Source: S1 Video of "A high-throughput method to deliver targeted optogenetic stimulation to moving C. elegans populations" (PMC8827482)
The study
The authors build a camera and projector system that tracks many Caenorhabditis elegans on an agar plate and shines patterned light on chosen body regions, to study responses to activation of touch neurons.

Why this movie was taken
It is an excerpt from a head and tail stimulation recording. Adults of strain AML470 express the red-light-gated channel Chrimson in the six gentle touch neurons (mec-4 promoter). Worms are imaged under infrared dark field at 30 frames per second; the movie's playback rate is not stated. In these experiments head, tail or both get 0.5-mm red spots for 1 s every 30 s, at randomly drawn intensities that include zero. Numbered yellow x: tracked animal; yellow line: its track. The green-framed inset enlarges one animal (green box in main view): green dot, head; green line, centerline. Red: stimulation. The central ring of dots is a projected time stamp, not worms. Scale bars: 1 cm (main), 1 mm (inset).

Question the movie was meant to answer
Where does red light fall on each moving animal, and how does the animal move before, during and after it?

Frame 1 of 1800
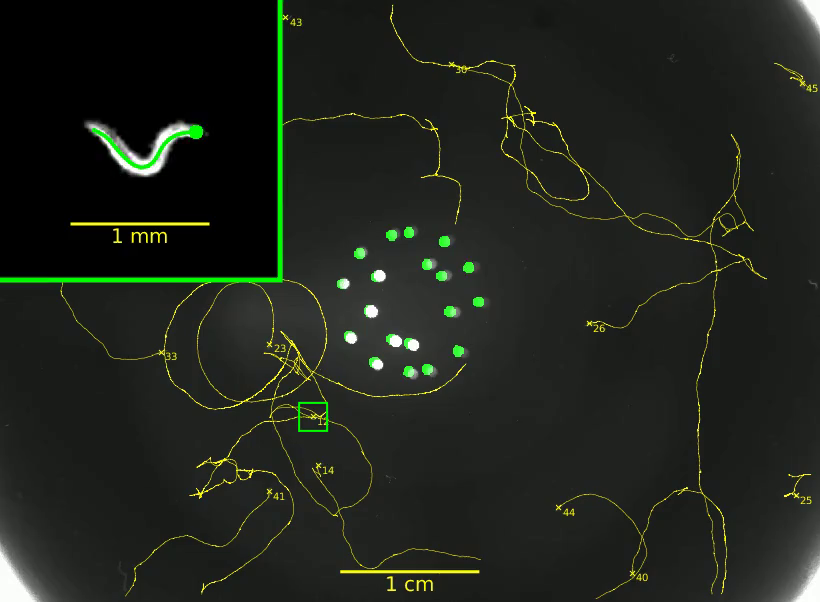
Each adult *C. elegans* on this plate crawls by passing dorsoventral bends along its body, and its six gentle touch neurons can interrupt or speed up that rhythm. From other work, the anterior cells (ALML, ALMR and AVM) sense touch on the front half and drive reversal, largely through the backward command interneurons AVD and AVA. The PLM pair in the tail promotes forward acceleration through PVC and AVB; PVM contributes little. Touch normally opens the MEC-4 channel complex. Here Chrimson lets red light depolarise the same neurons directly, so the experiment asks how the circuit weighs head against tail input. A 0.5-mm spot spans roughly half of an adult, so it should reach one set of touch neurite endings while largely sparing the other.

No red light falls on any animal now, so behaviour should be spontaneous. Worm 12, enlarged, holds a deep mid-body bend flanked by opposite curvature toward the head and tail, a normal crawling posture, although one frame cannot show whether the wave is travelling forward or backward. The tracks record earlier behaviour: long smooth arcs and loops indicate sustained runs, while sharp kinks and tangles, as near worm 23, probably mark reversals and turns, some perhaps evoked by earlier stimuli.

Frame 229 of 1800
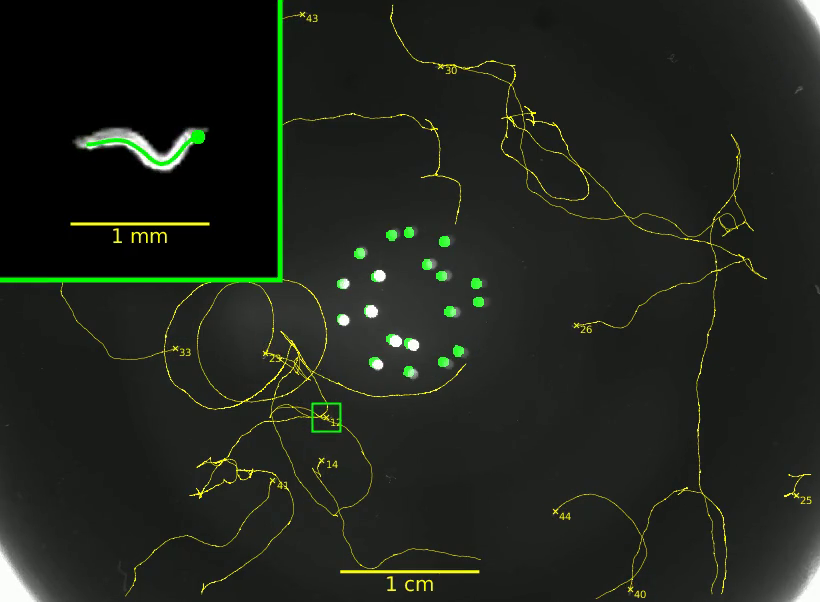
Worm 12 is running forward spontaneously, which settles the direction left open earlier. Its head swings to one side, and that bend then lies farther back, behind the head, as the animal advances head-first by about one body length (roughly 1 mm). If each movie frame is one camera frame, this takes about 7.6 s, or 0.12 mm/s.

From other work, forward command neurons such as AVB and PVC support B-type motor neurons, which excite muscle on one side while D-type GABA neurons relax the other. Stretch feedback then passes each bend tailward.

No red reaches worm 12, so its run is a baseline, but two other animals are already being stimulated. Worm 33 is lit at both ends from about 0.4 s; it moves only about 0.1 mm over the next 2 s, then runs at about 0.2 mm/s, and its pace before the light is unknown. Worm 40 runs about 1.2 mm until both its ends are lit at about 6.9 s, and it stops as the light comes on, perhaps because anterior and tail touch commands collide. Among unlit animals, 26 and 43 travel about 1 mm, 23 about 0.7 mm, 14 and 44 about 0.4 mm, and 25 does not move, probably reflecting individual locomotor state. Worm 45's marker disappears near the plate edge while an animal is still visible there, so that is a tracking loss.

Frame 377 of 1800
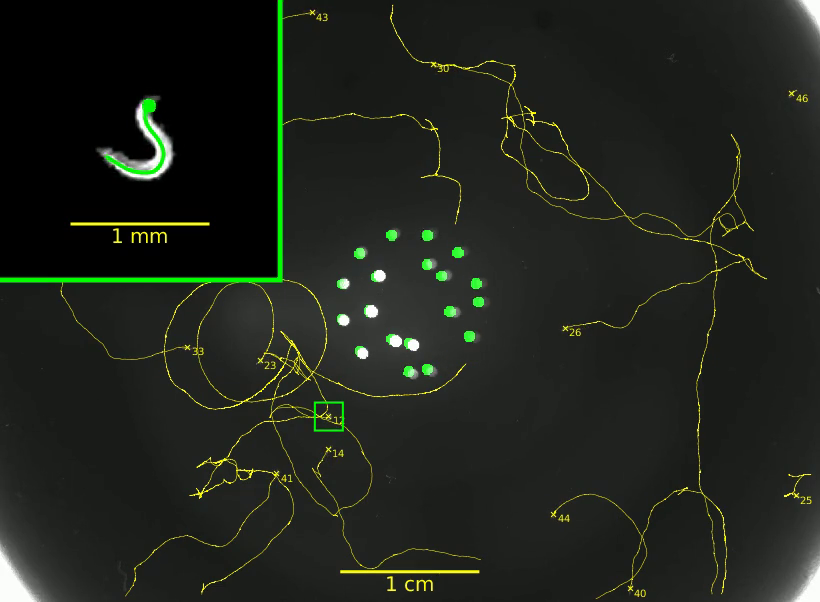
Worm 12 turns sharply without any visible red stimulus, redirecting its run. After crawling slowly with a shallow posture, it lifts its head to one side, then folds its front half into a deep hook pointing back alongside the body. The head then uncurls, and the deep bend lies farther toward the tail by the end, leaving the head roughly perpendicular to its earlier heading. This tailward passage indicates continued forward drive; I see no clear reversal. The body centre shifts only about 0.2 mm in about 5 s (at one camera frame per movie frame), because the animal is pivoting.

From other work, head and neck motor neurons such as SMD and RIV drive steep turns; an unusually strong burst on one side probably started this one. It resembles a shallow omega turn but never closes.

Worm 40 stays where its two-ended pulse stopped it, moving less than 0.1 mm although the light goes off near the start of this interval, so a brief touch input may be followed by a much longer pause. Unlit worm 14 instead speeds up and advances nearly 1 mm, so pace also changes within individuals without Chrimson drive. Worm 46 is newly tracked where an animal had remained visible after worm 45's marker vanished, so it is probably the same animal.

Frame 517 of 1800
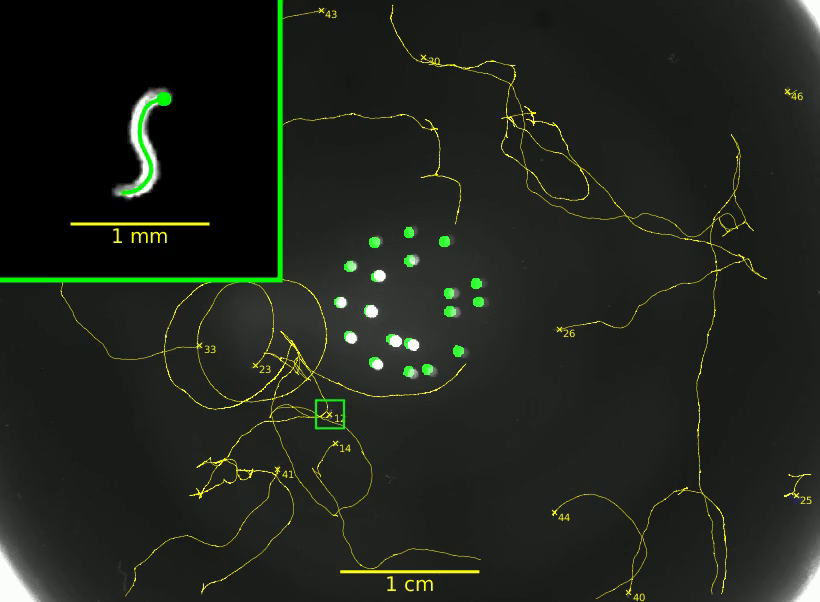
Chrimson pulses reach worms 43, 44 and 41 one after another, and which end is lit appears to matter. On worm 43, light falls only on the trailing end, probably on PLM neurites in the tail, while the other end is targeted without light. It keeps advancing at about 0.14 mm/s, with no clear speed-up or reversal. Worm 44 is lit only on its leading end, probably over anterior touch neurites. It had been creeping forward, then backs about 0.2 mm along its path, starting roughly half a second after light onset, and stays put. This fits anterior drive through AVD/AVA. Worm 41, advancing at about 0.1 mm/s, is lit at both ends and starts backing within about 0.6 s, so head drive may be winning there. Worm 25 has both ends targeted at zero intensity and stays motionless, as it already was.

Unlit worm 12 completes its turn. Its deep bend moves tailward and relaxes while its front extends, then its head swings into a new bend. Forward drive therefore persists, although the body centre moves only about 0.2 mm. Worms 30 and 33 each run about 0.9 mm, again showing how variable unlit pace is.

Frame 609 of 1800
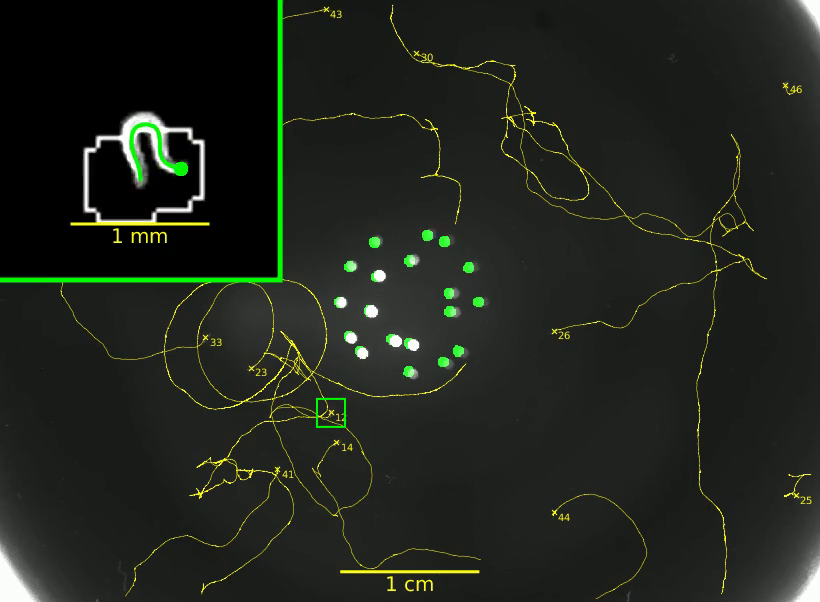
Worm 12 makes a second, tighter turn, so its reorientation was not complete as I wrote earlier. Its head curls into a hook and meets the body near the tail, nearly closing an omega, then opens outward with a small opposite bend at the front. The deep bend has shifted toward mid-body, so forward wave propagation probably resumes. This takes about 3 s if movie and camera frames match. A strong one-sided head and neck motor burst, then its release, would explain the sequence.

Chrimson drive did not visibly start this turn, as no red reaches worm 12. An outline appears only as the animal uncurls; it may mark head-plus-tail targeting at zero intensity or just before light.

Worms 14 and 46 are both lit at head and tail, and both stop. Worm 14 had been advancing at about 0.1 mm/s; light is stronger on its leading end, and it moves less than 0.05 mm from light onset. Worm 46 makes most of its 0.5 mm shift before the light and halts within about 0.6 s of onset. Opposing touch commands could produce such a pause. Worm 41 backs a little farther after its two-ended pulse, pauses, then crawls forward again, which leaves almost no net travel. Worm 44 stays put after its head-end pulse.

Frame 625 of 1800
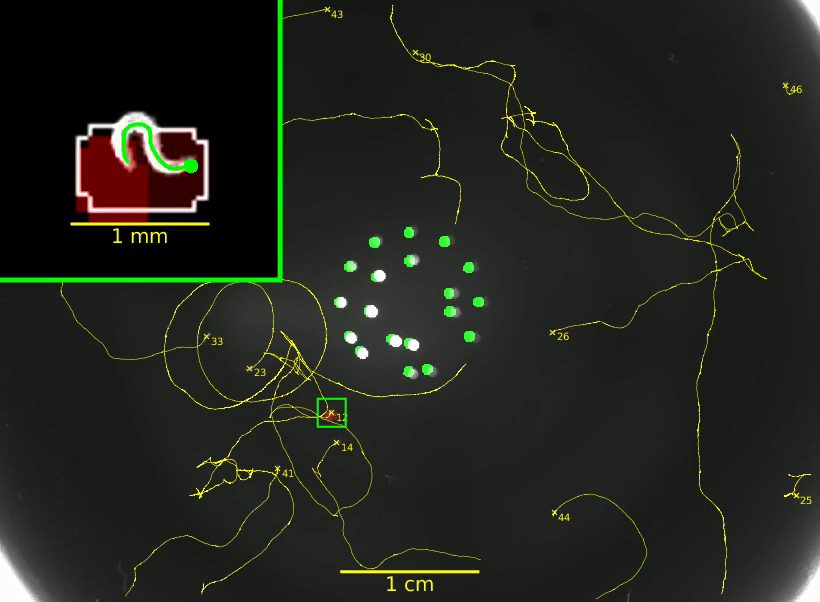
Worm 12 is now driven at both ends by Chrimson, yet its forward body wave continues through the opening part of the pulse. Light is weaker over the head and stronger over the tail, so PLM probably receives more drive than the anterior touch neurons. Because the body is still folded, the two spots nearly abut. During about 0.5 s (if movie and camera frames match), the head keeps extending, the deep bend shifts tailward and the tail limb shortens. The gap between head and tail widens from roughly 0.3 to 0.45 mm, with no sign of reversal.

This motion began before the light, so it is not clearly a response. Strong tail input may be outweighing head input at the command interneurons. Alternatively, turning itself may gate the touch signal: other work shows that stimulation of these neurons evokes fewer reversals during turns.

The outline noted earlier evidently marked targeting just before light, rather than a zero-intensity trial.

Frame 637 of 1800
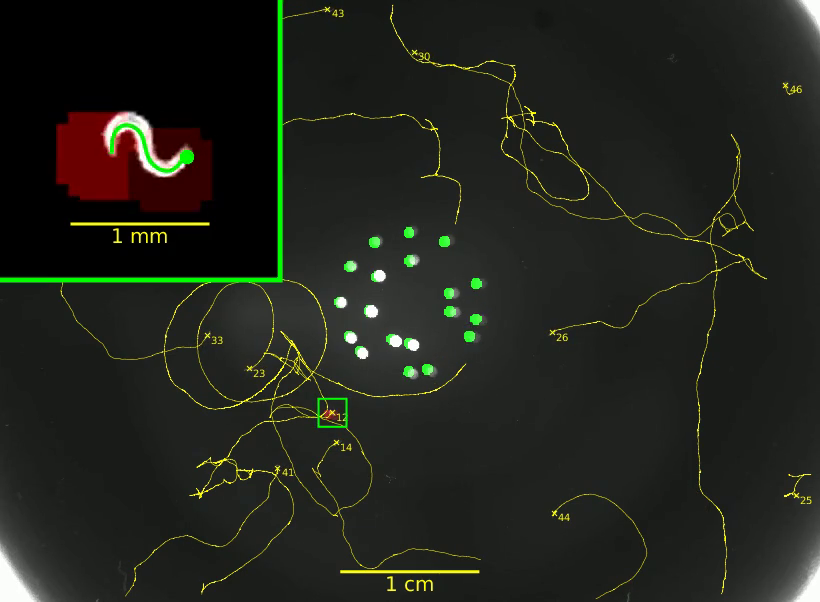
Worm 12 keeps its forward wave going almost to the end of its two-ended Chrimson pulse, so this pulse triggers no visible stop or reversal. In about 0.4 s (if movie and camera frames match), the head swings away from the hook. The bend behind it deepens and lies a little farther from the nose, while the old deep bend sits closer to the tail. The head-to-tail gap widens from about 0.45 to 0.54 mm as the body opens into an S, the posture of resuming a crawl.

Tail light remains the stronger, which fits PLM drive through PVC and AVB outweighing anterior input, but the turn program alone would give the same sequence.

The outline disappears while red remains, so it probably marks the commanded pattern, with light following shortly after, rather than only the moment before light as I wrote. The body therefore moves slightly within its spots, and the boundary between head and tail drive near mid-body is imprecise.

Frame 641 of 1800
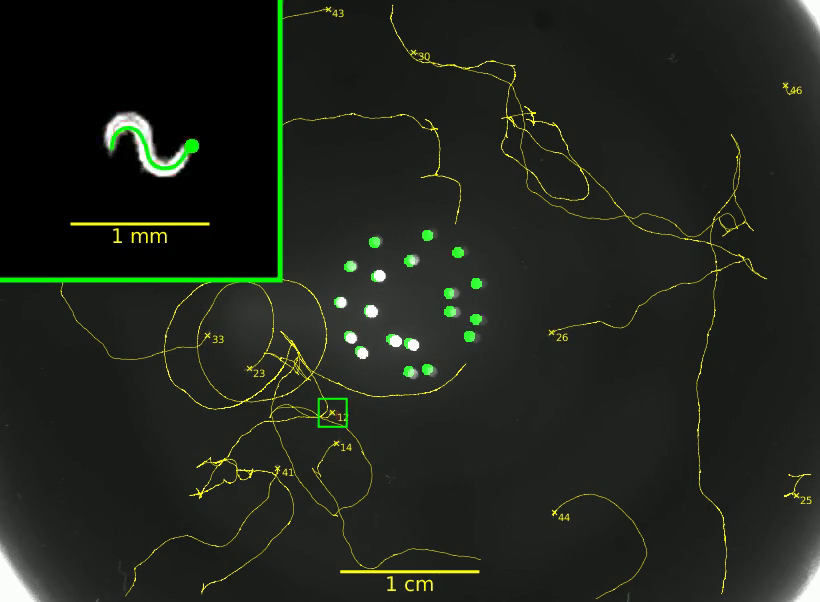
Worm 12's two-ended Chrimson drive ends here with the forward body wave still running: red light is gone from both head and tail within two frames. The head swings about 0.08 mm farther in the direction it was already bending. The bend behind it edges tailward and the tail tip barely moves, so the head-to-tail gap grows only from about 0.54 to 0.58 mm. This continues the head sweep that started before light-off, with no visible reversal or rebound.

From other work, Chrimson closes within tens of milliseconds, so direct current into the touch neurons should fade quickly, while their calcium and downstream command activity can last longer. The interval is only about 0.13 s (if movie and camera frames match), too short to show whether tail drive leaves the run faster. The disappearance of light shortly after the outline supports the short lag between command and projection suggested earlier.

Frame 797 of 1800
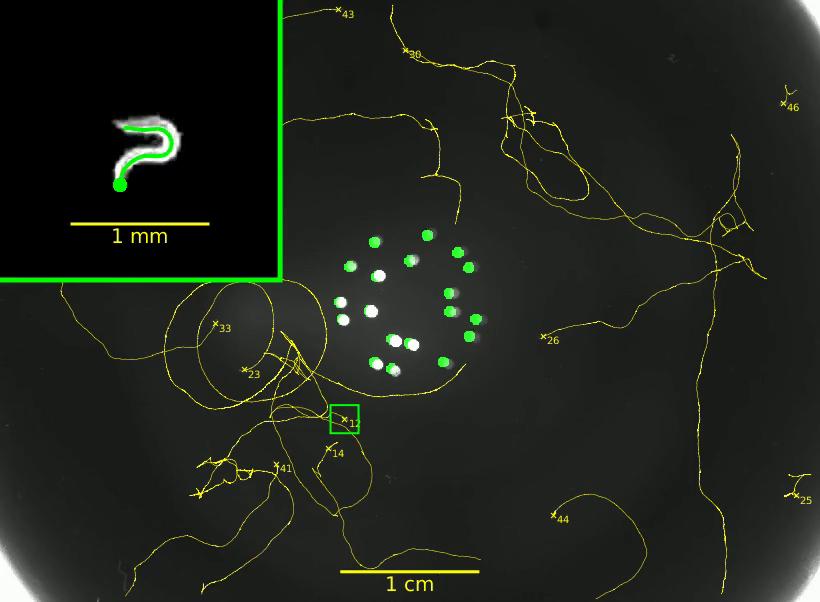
Worm 12 leaves its pulse in a faster forward run, then folds into another deep turn. Alternating bends pass tailward and its centre travels about 0.7 mm in 2.6 s (if movie and camera frames match), roughly 0.27 mm/s versus 0.12 mm/s at baseline. Tail-driven PLM input may have left AVB/PVC activity raised, but recovery from the turn could also give this speed; without a matched unlit turn, they cannot be separated.

About 3.5 s after light-off, the head hooks sideways and the front half folds into a hairpin. The head then swings out with an opposite bend, leaving the heading nearly reversed without visible backing. No red reaches worm 12 here, so this is probably another spontaneous head-motor burst.

Worms 23 and 30 are each lit at both ends, weakly in 23 and strongly in 30, and both stop. Worm 23 had been advancing at about 0.1 mm/s and does not move again in this interval; worm 30 halts from about 0.2 mm/s within half a second. Anterior drive may be cancelling forward drive without tipping either animal into reversal. Worm 14, which had stopped at its own two-ended pulse, retreats about 0.7 mm along its track, starting at least 2 s after its light went off, so the link is weaker.

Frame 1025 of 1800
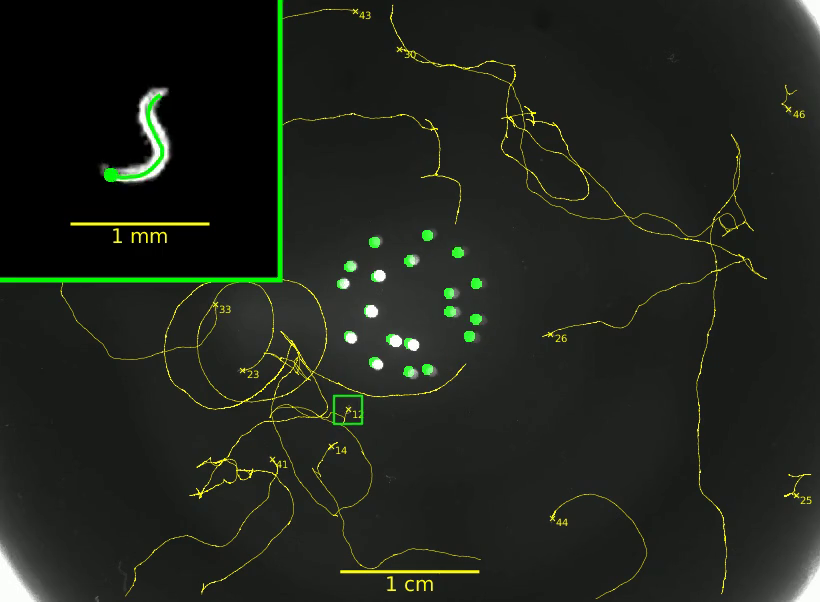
Worm 12 switches from forward crawling to a spontaneous reversal. It first leaves its turn head-first by about 0.3 mm and pauses for about a second. Its bends then run from tail to head as its centre backs roughly 1 mm tail-first over about 5 s (if movie and camera frames match), and the backing continues at the end. No red reaches it, and its own pulse ended about 8 s before the backing began, so direct Chrimson drive is unlikely.

From other work, AVA and its partners AVD and AVE take over from AVB during reversals, and A-type motor neurons carry the wave headward.

Worm 26 is lit at both ends and ends about 0.5 mm back along its track, but it had already begun retreating, by about 0.2 mm, before the light. It pauses around the pulse and backs about 0.4 mm more from about 2 s after onset, so touch drive may have prolonged the retreat but did not start it.

Worm 33 is lit only at its trailing end, with the head targeted without light. It keeps running forward at about 0.2 mm/s, close to its previous pace, as tail PLM drive would allow. Worm 30 stays still for about 5 s after its two-ended pulse, then moves off. Worm 23 stays almost still, and unlit worm 43 runs over 1 mm.

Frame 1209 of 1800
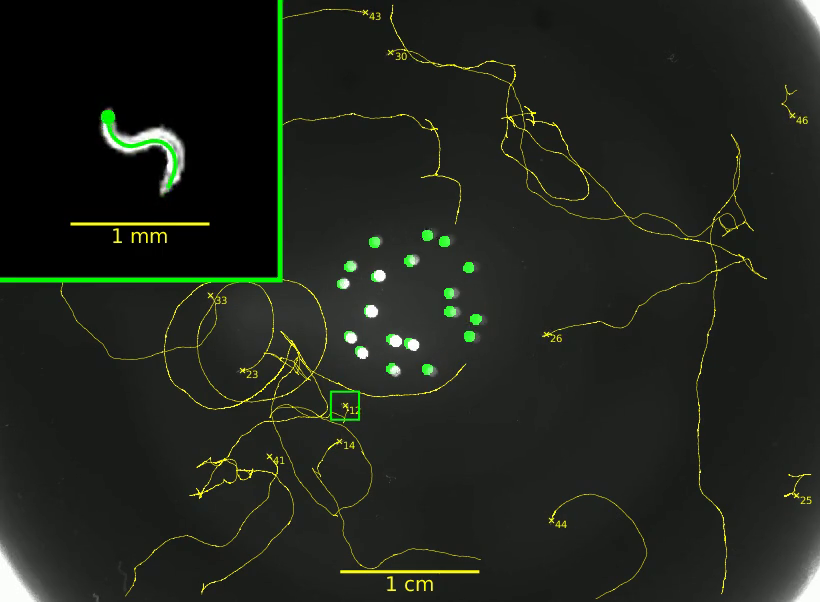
Worm 12 ends its reversal with a full omega turn and resumes forward crawling, completing the reversal-turn-run sequence worms use to change direction. Its head curls until it meets the body near the tail, passes beside the tail tip, then opens out with the body axis rotated by roughly 125°. A new head bend then moves tailward and an opposite bend follows, so forward drive is restored. This takes about 6 s (if movie and camera frames match), while the body centre shifts only about 0.4 mm because most of the motion goes into rotation.

From other work, as AVA and RIM activity falls, RIV and SMD drive the deep, usually ventral, bend, and AVB then regains control. No red reaches worm 12, so the sequence looks spontaneous.

Worm 26 stays nearly still after its retreat, then creeps forward about 0.2–0.3 mm. That could be slow recovery from touch drive, but because its retreat began before the light, an ordinary spontaneous pause is equally possible. Worm 14 now moves about 0.7 mm, so its earlier stillness was temporary.

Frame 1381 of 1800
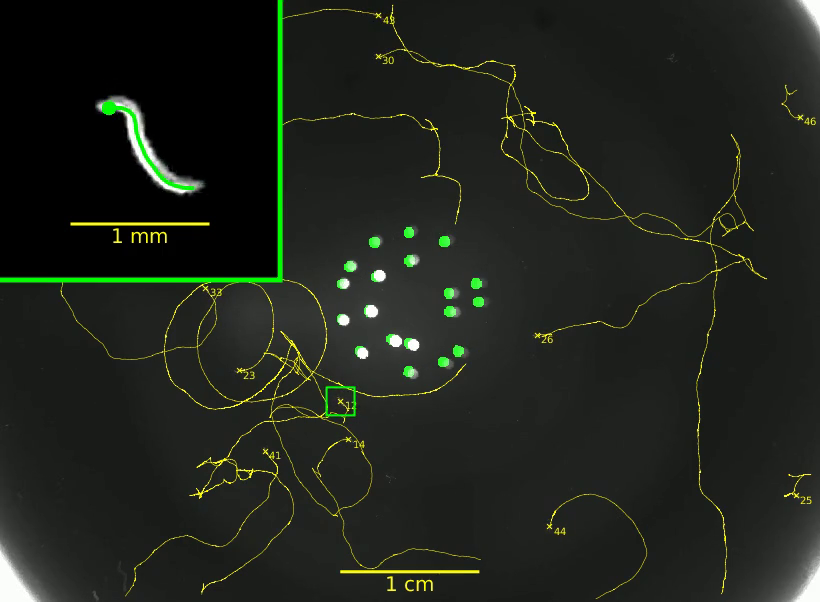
Worm 12 settles from its omega turn into a slow forward run, so the forward circuit has taken over from the turning program. The bend nearest the tail relaxes and leaves at the tail tip while the one ahead takes its place, and the head swings to one side, to the other and back in about 4 s (if movie and camera frames match). The body is now much shallower. Its centre advances only about 0.4 mm in 5.7 s, roughly 0.07 mm/s, below the 0.12 mm/s baseline; AVB drive is probably modest. No red reaches it.

Worm 43 is weakly lit at both ends, 30 s after its previous pulse, and keeps advancing at about 0.2 mm/s. Unlike other moving animals lit at both ends, it neither stops nor backs, perhaps because the light is too weak to engage the reversal circuit.

Worm 44 provides an unlit comparison: both its ends are targeted at zero intensity, and it keeps creeping forward at about 0.1 mm/s. It had backed when its head end was lit earlier, so targeting alone does not explain that reversal.

Worm 26 now advances about 0.6 mm, so its pause has ended. Worm 23 creeps about 0.2 mm and worm 25 remains still.

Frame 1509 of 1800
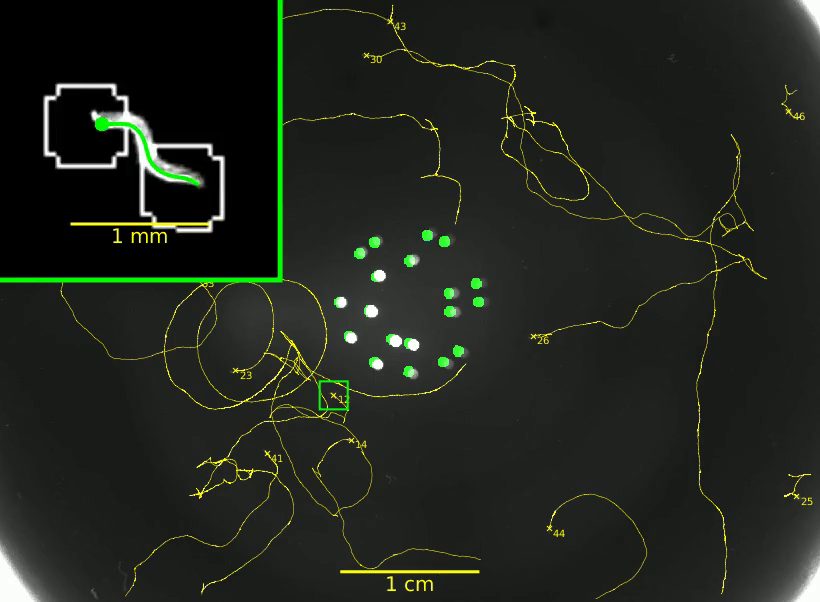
Worm 12 is now in a steady, unlit forward run, and its two ends are being targeted again. A head bend passes tailward and an opposite bend forms behind the nose. Its centre advances about 0.6–0.7 mm in 4.3 s, roughly 0.15 mm/s, so AVB-supported forward drive has probably recovered after the omega turn. The new outline appears 900 frames after the one at frame 609, matching the 30 s schedule and supporting one camera frame per movie frame. No clear red has reached it yet. Unlike last time, any pulse now would arrive during a run, when other work shows touch input evokes reversals more readily than during turns (PMC11460506).

Worm 41 gives the clearest light-linked change. It was advancing at about 0.1 mm/s, is lit at both ends, more strongly at its leading end, and backs about 0.3 mm starting about half a second after onset, much as in its first pulse. That fits an anterior-touch reversal through AVD/AVA despite tail drive. Worm 14, lit strongly at both ends, stops and slips back less than 0.1 mm. Worm 46 also travels back along its track, but it began several seconds before its two-ended pulse and halts around light-off, so light did not start that retreat. Worm 25, also lit at both ends, shifts less than 0.1 mm.

